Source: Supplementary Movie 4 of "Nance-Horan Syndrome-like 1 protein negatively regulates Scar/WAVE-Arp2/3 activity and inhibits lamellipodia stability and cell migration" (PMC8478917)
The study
The authors examine NHSL1, a little-studied protein of the Nance-Horan Syndrome family, in cultured cells. They ask where it sits, what it binds, and what happens to lamellipodia and cell movement when its level is changed.

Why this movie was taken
It is a scratch-wound test of directional migration in MCF10A cells, a normal human breast epithelial line. Confluent monolayers were scratched with a pipette tip and treated with mitomycin C to block cell proliferation. Three panels are shown side by side, labelled in the frames: control shRNA (left), NHSL1 shRNA A (middle) and NHSL1 shRNA B (right); A and B are two different shRNAs against NHSL1. Imaging is wide-field time-lapse phase contrast, with no fluorescent marker. Frames were taken every 5 min for about 12 h; the printed clock (hours:minutes) runs from 00:00 to 12:02. Scale bar 300 µm.

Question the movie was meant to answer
Does lowering NHSL1 change how the cell sheets move into the scratch, compared with control shRNA, and do the two shRNAs behave alike?

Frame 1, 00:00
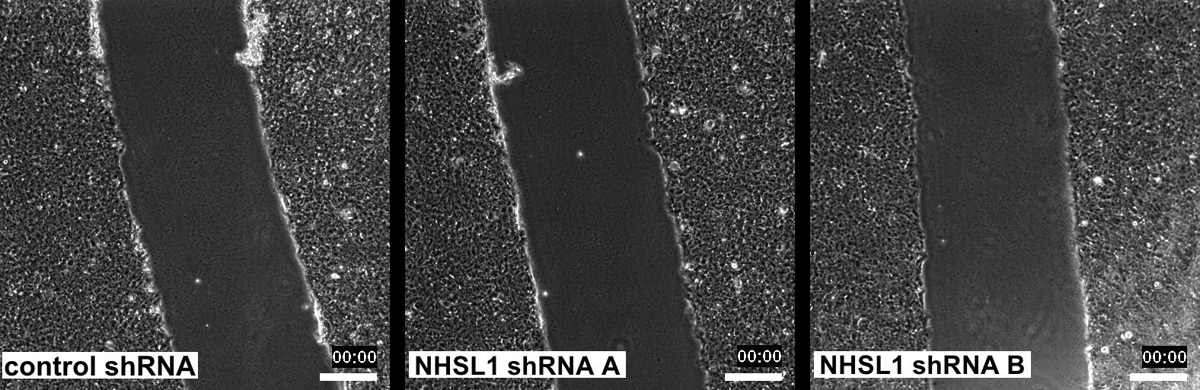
These MCF10A sheets are dense epithelial monolayers that have just lost a strip of neighbours, and the cells along each cut now have a free side facing bare substrate. In such sheets, losing contact on one side typically triggers Rac signalling. Rac activates the Scar/WAVE complex and Arp2/3, which build branched actin that pushes out a lamellipodium, while cadherin junctions let the front cells pull on the rows behind. NHSL1 belongs to a little-studied family, and the test here is whether it helps or restrains this advance. Because mitomycin C blocks division, closure should mainly reflect migration and spreading rather than added cells.

At time zero none of the sheets has visibly responded. All three are confluent and tightly packed right up to the cut, and the margins are sharp, fairly straight and edged with a bright phase halo, probably from retracted or thickened cell borders, with no broad lamellipodia resolvable at this magnification. Clumps of scraped-off cells cling to the margin in control and shRNA A, and scattered round, bright cells are probably loose or dying. The gaps are similar, roughly 700–800 µm across, so the three sheets start with comparable distances to cover, and no knockdown effect on the resting monolayer is obvious.

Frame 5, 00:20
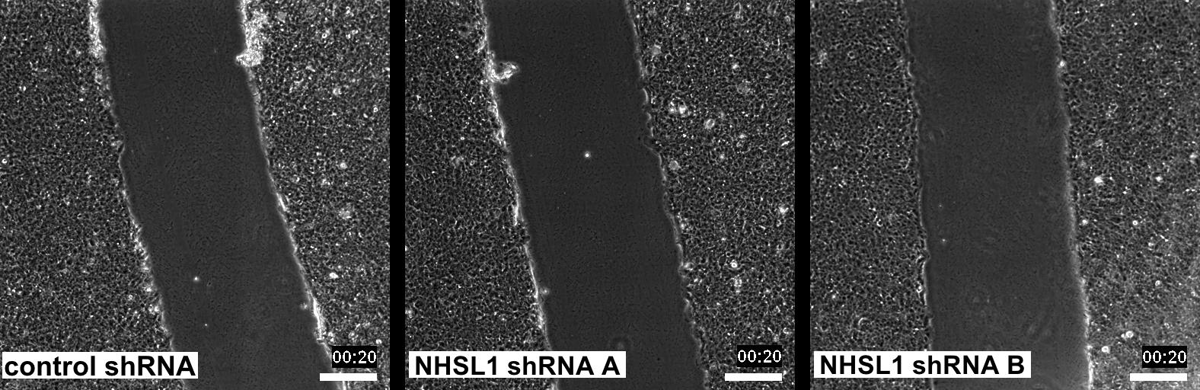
The sheets have barely begun to respond. Over these 20 minutes the gaps narrow by only about 2–8 µm in all, a few micrometres per margin at most, so edge cells in control, shRNA A and shRNA B keep nearly the same outline. A shift of a few micrometres in each field early on moves sheet and edge together on both sides of the gap, which is stage settling rather than migration.

The clearest movement is local. In shRNA A, a flap of scraped-off cells that reaches about 155 µm into the gap is already drawing back, to about 135 µm by 00:20. Its cells are probably still joined to the sheet and pulled in by actomyosin contraction, although passive folding could look similar. The control clump stays attached.

A slow start is expected: in other wounded epithelia, edge cells must repair damage, activate Rac, form new adhesions and build lamellipodia large enough to pull the rows behind. Small protrusions would be hidden by the bright halo here. Lowering NHSL1 has not visibly triggered an earlier start, nor made the margin retract.

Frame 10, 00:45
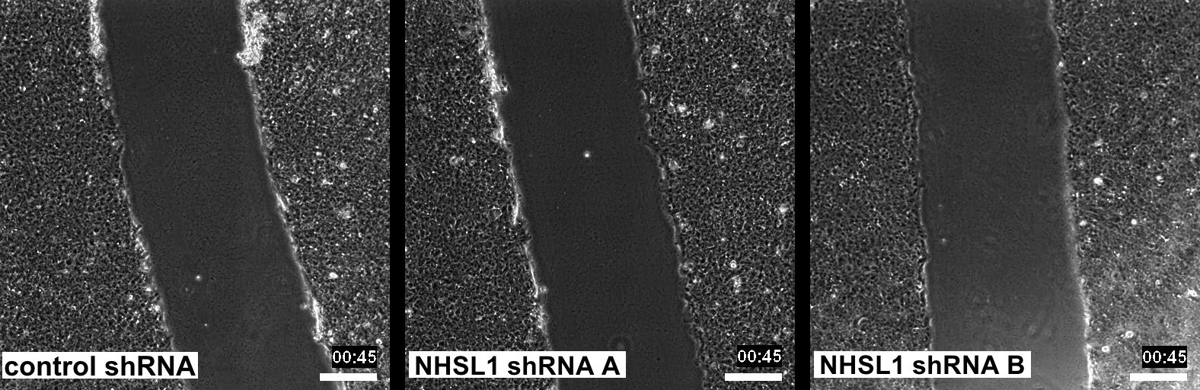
The sheets are creeping at most, now 45 minutes after the scratch. The gaps narrow by a further 5–9 µm in control, shRNA A and shRNA B, only a few micrometres per margin, and no broad lamellipodia or leader cells can be resolved. The brightening at the lower part of shRNA B is uneven illumination, since the cells and edge beneath it keep their positions.

The one clear change is local. In shRNA A, the flap of scraped-off cells keeps drawing back steadily, from about 135 µm at 00:20 to about 95 µm at 00:40, then drops faster to about 65 µm by 00:45. Such a sustained retraction suits cells still joined to the sheet, pulled in by actomyosin contraction and cell–cell adhesion, although passive folding in the medium could look the same. The control clump stays in place. One damaged patch says nothing about NHSL1, so knockdown still shows no visible effect on when the sheets begin to advance.

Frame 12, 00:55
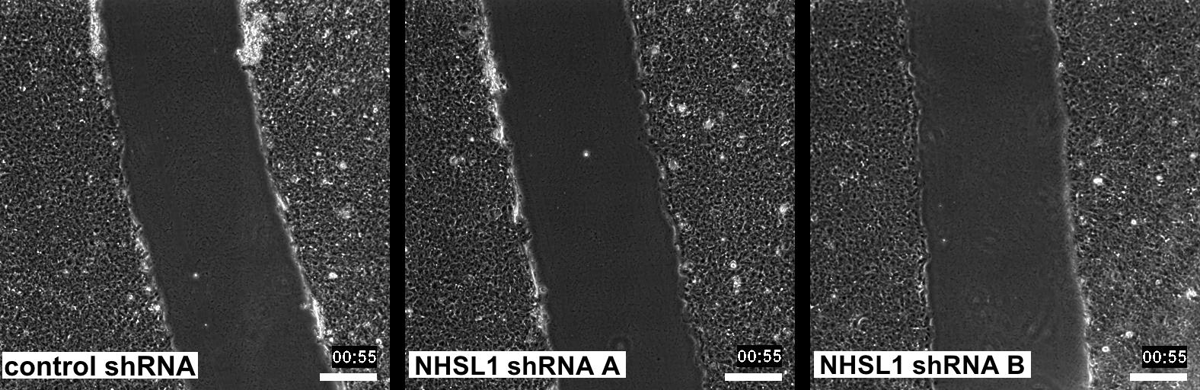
All three sheets remain in the slow opening phase at 55 minutes. The gaps narrow by only about 2–4 µm in these 10 minutes, a micrometre or two per margin, so edge cells in control, shRNA A and shRNA B have scarcely gained ground, and the rounded cells behind the shRNA B margin keep their distance from it. The brightening over shRNA B fades while its cells stay put, which supports the earlier reading of uneven illumination.

In shRNA A, the flap is now a low mound about 60 µm high against the margin and is still settling. Its retraction has lasted since the scratch but stays local: the margin beside it does not recoil. Edge cells are probably building adhesions and small protrusions, too small to resolve here, and at this pace 10 minutes of advance barely shows. The lack of difference between panels therefore does not rule out an NHSL1 effect on migration.

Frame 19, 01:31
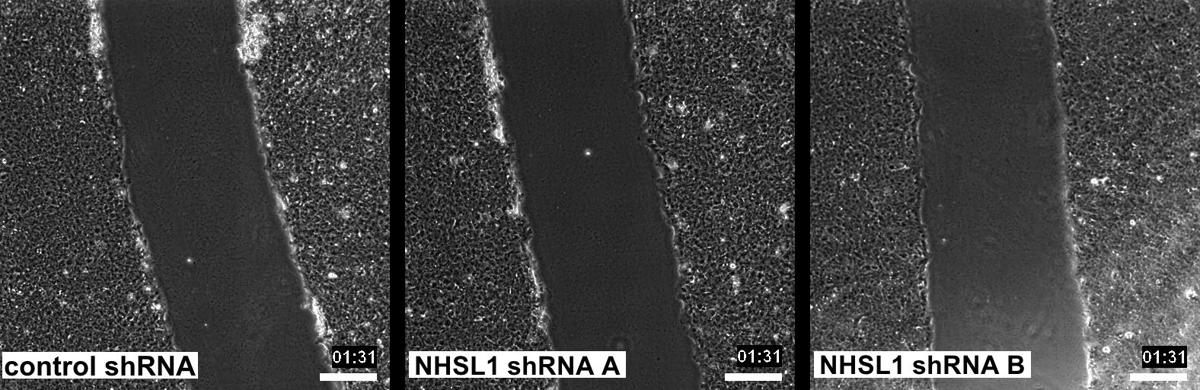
The sheets have begun a slow advance. Over these 36 minutes the gaps narrow by roughly 8 µm in control, 15 µm in shRNA A and 11 µm in shRNA B, only 4–8 µm per margin and so easily missed between neighbouring moments. Since the scratch each gap has lost about 20–35 µm. No broad lamellipodia or leader cells are resolvable, and the scraped clumps stay attached in control and shRNA A.

The rows behind are already involved: cells about 75 µm back have moved 5–12 µm toward the gap since the scratch, and those at 150–220 µm by 3–10 µm, most in shRNA B. This would fit tension passed through junctions, or followers crawling by themselves. Front cells are probably still building traction.

One cell-level change occurs behind the shRNA B margin: a bright, rounded body gains a second lobe between about 01:06 and 01:11 and keeps it. This could be a dying cell blebbing or fragmenting, or loose cells touching; division is unlikely under mitomycin C, though not excluded. A single event cannot be attributed to NHSL1 loss.

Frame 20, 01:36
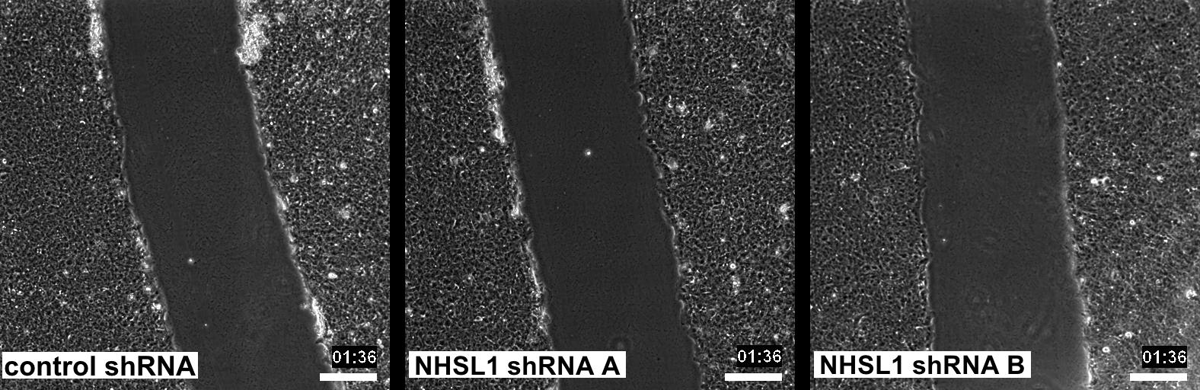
The sheets continue their slow early advance at 01:36. Over these 5 minutes the gaps narrow by only about 1–2 µm, so edge cells in control, shRNA A and shRNA B gain about a micrometre each, and the attached clumps stay in place. Behind the shRNA B margin, the rounded bodies keep the same spacing from one another and from the edge, as they would over so short a time even if the rows behind were creeping forward. The fading over that area is again uneven illumination, not cells spreading or thinning.

The two-lobed body there also keeps its shape and place. It shows no further blebbing or break-up, so its nature stays open between a dying cell and touching loose cells.

With gains this small, the interval cannot tell whether NHSL1 loss alters the advance.

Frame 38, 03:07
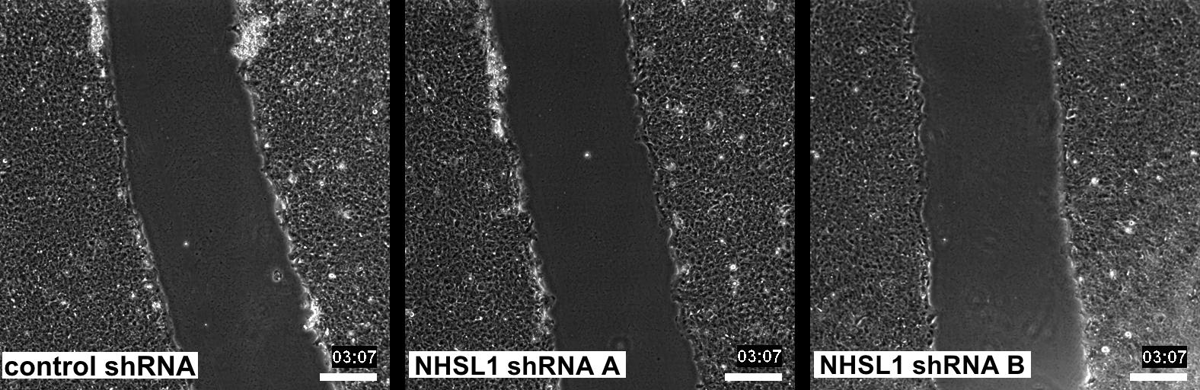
The sheets are advancing steadily. Over these 90 minutes the gaps narrow by about 26 µm in control, 43 µm in shRNA A and 27 µm in shRNA B, or some 13–21 µm per margin, and the margins become more scalloped. Some front cells or small groups have probably built stronger lamellipodia and adhesions than their neighbours, although the protrusions themselves are not resolved.

The rows behind follow, by less with depth. In this interval cells about 75 µm back move roughly 6–15 µm toward the gap, those at 150–220 µm about 4–8 µm and those near 300–370 µm only 2–5 µm, in all three sheets. That is how front cells pulling through junctions would look, though followers may also crawl themselves.

The shRNA A gap is now slightly ahead, having lost about 11% of its width against 6–7% in the other two. With shRNA B level with control, this is not yet an effect of NHSL1 loss.

Behind the shRNA B margin, the two-lobed body loses its second lobe between about 02:06 and 02:36, as a dying cell breaking down or a loose neighbour leaving would. A nearby rounded body gains a bright companion at about 02:16–02:31.

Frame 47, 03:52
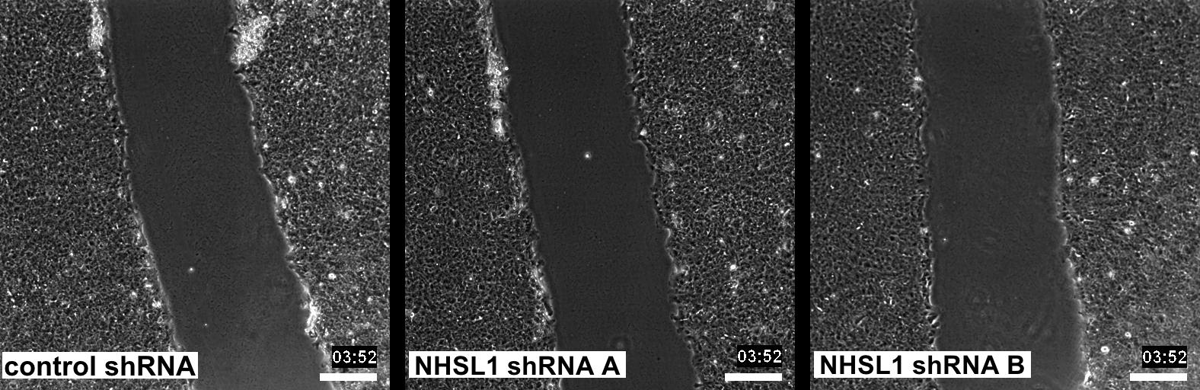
Edge cells are advancing unevenly, and the margins are taking on a stepped outline. The clearest case is one shRNA B margin: a shelf of front cells leads, and beside it the margin runs back in a smooth, bright-rimmed arc, a shallow bay of bare substrate some 130 µm long that lags the shelf by roughly 30–40 µm. The step was already forming at 03:07 and sharpens here. The shelf cells probably have stronger Arp2/3-driven protrusions and adhesions, while the smooth arc would fit tension along the lagging edge, perhaps an actin cable. Neither is visible in phase contrast.

Behind the step, thin bright streaks run roughly perpendicular to the margin from about 03:32–03:37. They may be cells or junctions stretched by forward pull, but aligned cell borders or debris would look similar.

The other sheets move as well. The gaps narrow by about 11 µm in control and 19 µm in both shRNA A and shRNA B in 45 minutes. This is the first interval in which both knockdowns outpace control, but the margin gains are only 6–10 µm, too small to credit to NHSL1 loss.

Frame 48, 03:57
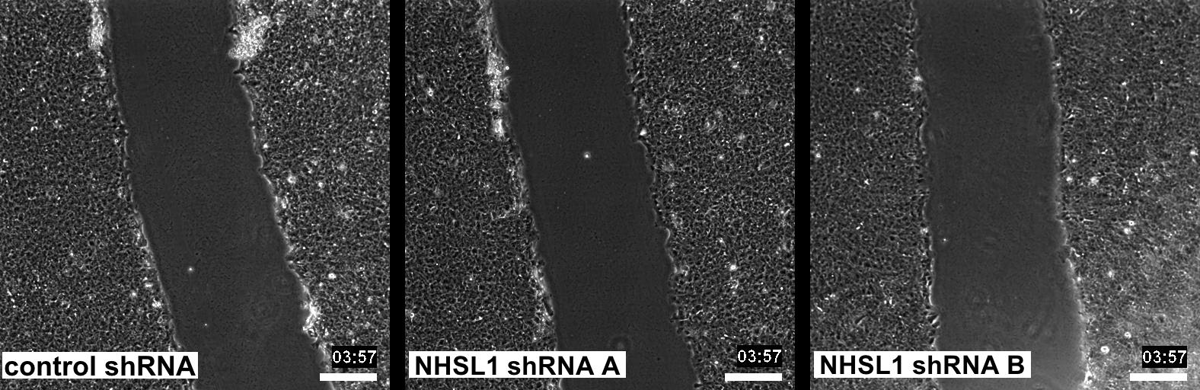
The sheets gain only a micrometre or so per margin in these 5 minutes; the gaps narrow by about 1–3 µm, as expected at the current slow pace. In shRNA B, the leading shelf and the arc-shaped bay beside it keep their outline. The shelf cells are therefore not surging ahead as fast leaders. Slow protrusion balanced by tension from attached neighbours would fit.

The bright streaks behind the step also keep their length and place, and the rounded bodies deeper in the sheet keep their distance from the edge. This gives no support to the idea that the streaks are cells being actively stretched, though it does not exclude steady tension. The brightening over this region is uneven illumination again, since the cells beneath it do not move.

With gains this small in every panel, the interval adds no evidence for or against an NHSL1 effect on migration.

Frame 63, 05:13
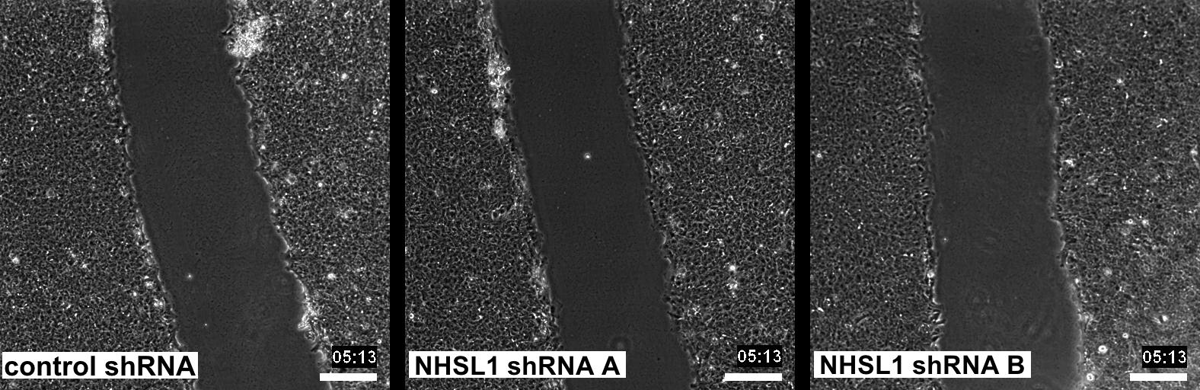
All three sheets keep advancing, and the pace is rising a little. In 76 minutes the gaps narrow by about 27 µm in control and 37 µm in each knockdown, or 13–19 µm per margin. Since the scratch, control has lost about 12% of its width, shRNA A about 19% and shRNA B about 14%. Stretches of shRNA B overlap control, so only shRNA A stands apart so far.

In shRNA B, the leading shelf pulls slightly further ahead and ends in a small tip, while the bay beside it deepens and keeps its smooth rim. The shelf has not become a runaway leader; mechanical coupling to its neighbours could restrain it. The bright streaks behind it fade from about 04:32, favouring transient cell alignment or debris over sustained stretching. The rows behind follow: cells at 150–220 µm move about 10 µm toward the gap in this sheet and those near 300–370 µm about 7 µm, against about 4 and 2 µm in control.

Another bright body appears beside a rounded pair there by 04:47, possibly a dying or extruding cell, or a loose one settling; it cannot be attributed to knockdown.

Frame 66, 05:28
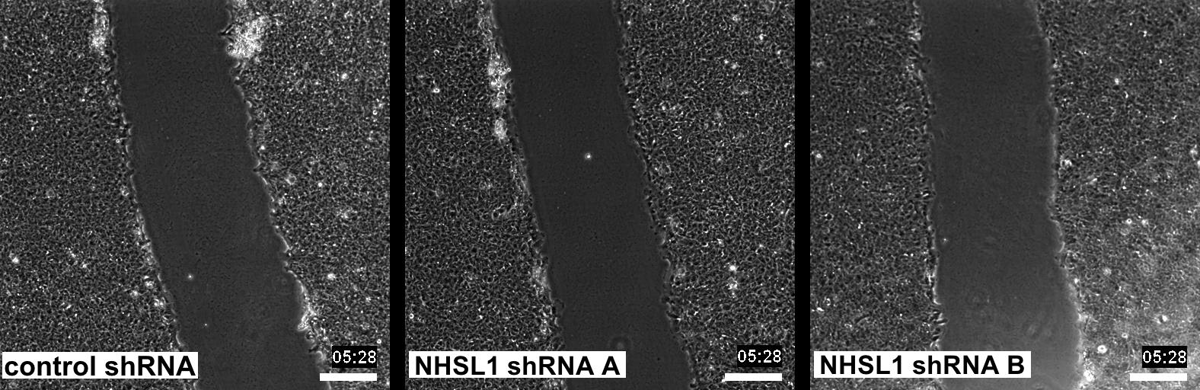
The sheets creep on at their recent pace. In 15 minutes the gaps narrow by about 6–7 µm in control and shRNA B and 10 µm in shRNA A, only 3–5 µm per margin, and the scraped clumps stay attached in control and shRNA A. There is no sudden switch to rapid collective closure in any of the sheets.

In shRNA B, the leading shelf keeps its tip and the bay beside it keeps its smooth rim, consistent with protrusion balanced by tension from attached neighbours, though neither force is visible here. The rounded bodies deeper in that sheet keep their spacing and distance from the edge, since followers at this pace would move only a micrometre or two. The brightening there is uneven illumination, not cell spreading. More than five hours in, shRNA A is somewhat ahead of control while shRNA B is still close to it.

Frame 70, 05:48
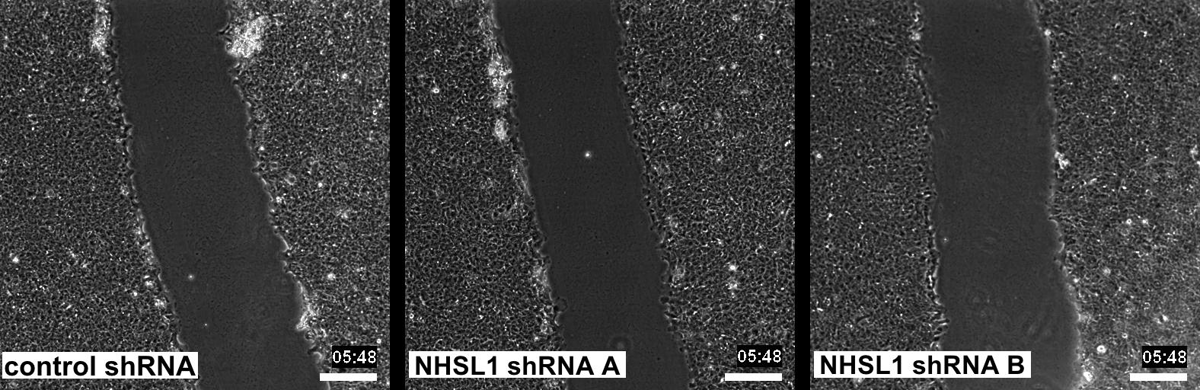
The sheets advance a little faster in these 20 minutes. The gaps narrow by about 8 µm in control and 13–14 µm in shRNA A and shRNA B, some 4–7 µm per margin, while the attached clumps stay put in control and shRNA A. Both knockdowns outpace control here, but a few micrometres over one short interval is weak evidence.

In shRNA B, the leading shelf keeps its tip and the bay beside it its curved rim. Cells there could still be extending and withdrawing small lamellipodia with little net gain. The paired rounded bodies deeper in the sheet keep nearly the same spacing and distance from the edge. In shRNA A, a front cell now shows a thin, rounded outline that projects a few tens of micrometres into the gap. A flattened cell front would look like this, and a lamellipodium may be part of it, though phase contrast at this scale cannot separate the two.

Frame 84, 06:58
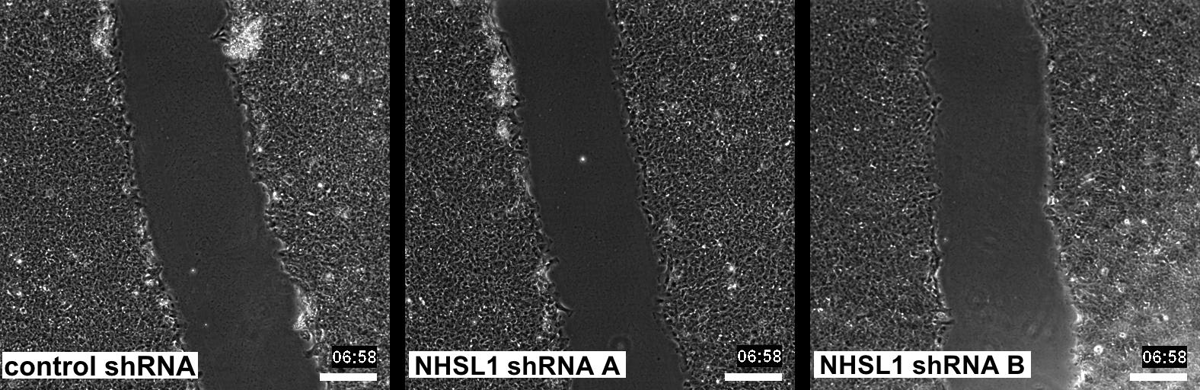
Edge cells in all three sheets are gathering speed. In 70 minutes the gaps narrow by about 36 µm in control, 48 µm in shRNA A and 41 µm in shRNA B, or 18–24 µm per margin. Control has now lost about 19% of its original width, shRNA A 28% and shRNA B 23%, so both knockdowns lead, although stretches of shRNA B still overlap control. In control, front cells have edged into the gap beside the attached clump, and in shRNA A one spindle-shaped front cell reaches out well ahead of its neighbours.

The shRNA B shelf now leads more clearly. Its front narrows to a point by about 06:23, gaining roughly 25–40 µm, while the bay beside it becomes shallower. Local protrusion and adhesion, restrained by attached neighbours, would explain this. Rounded bodies deeper in that sheet shift about 10–15 µm toward the gap while the opposite sheet moves the other way, so this is not drift and the rear rows are following.

A bright cluster farther along this margin shrinks to a single body by 06:23, and another appears behind the point at 06:58. Dying or loosening cells are possible, with no clear link to NHSL1.

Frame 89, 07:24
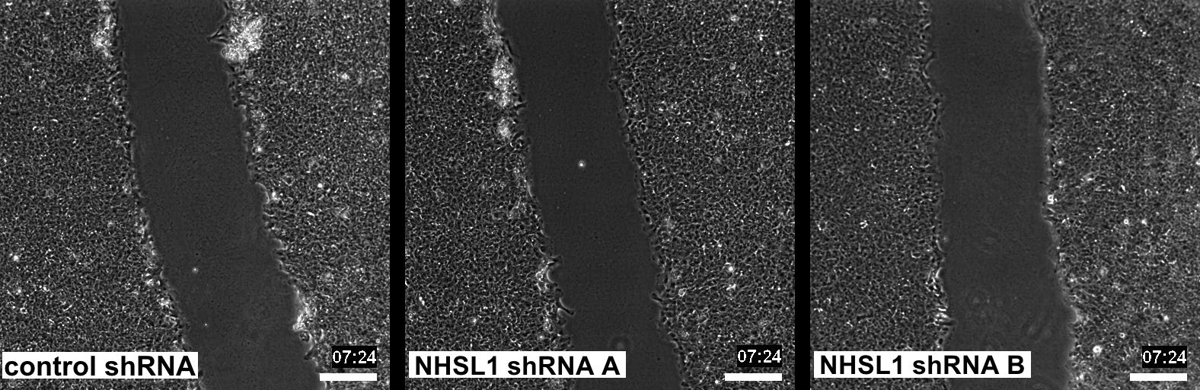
The sheets keep advancing without a pause. In 26 minutes the gaps narrow by about 13 µm in control and 19 µm in both shRNA A and shRNA B, some 7–10 µm per margin, which matches or slightly exceeds the pace of the previous hour. In shRNA B, the pointed front group itself gains little, so its neighbours make up most of the ground; protrusion at the point is probably balanced by tension from attached cells. Rounded bodies about 300 µm back move only a few micrometres.

The bright body just behind the point persists but changes shape. It goes from two-part to compact by about 07:09, looks ring-like at 07:14, then appears smaller and irregular by 07:24. A rounding, blebbing cell, perhaps dying or being extruded, would fit, though a loose cell turning or shifting focus could look similar. This single event cannot be tied to NHSL1 loss. Both knockdown gaps are closing a little faster than control, which adds to their small lead.

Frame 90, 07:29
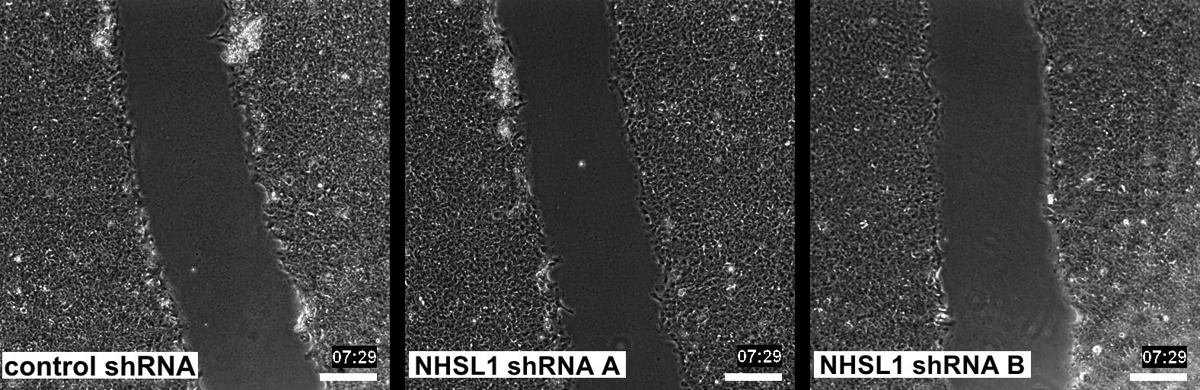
The sheets gain about 1–2 µm per margin in these 5 minutes, in line with their recent pace, so edge cells in control, shRNA A and shRNA B seem to hold only because the interval is short. In shRNA B, the pointed front group keeps its tip, and the rounded bodies deeper in the sheet keep their distance from it. The brightening over that sheet is uneven illumination, since its cells stay in place.

The bright body just behind the point stays put but changes again, from an irregular ring with a tail to a fuller, compact shape. Repeated changes at one spot suit a blebbing, perhaps dying cell still attached to the sheet, though a loose cell rocking or shifting focus remains possible. So short an interval adds nothing on the difference between either shRNA and control.

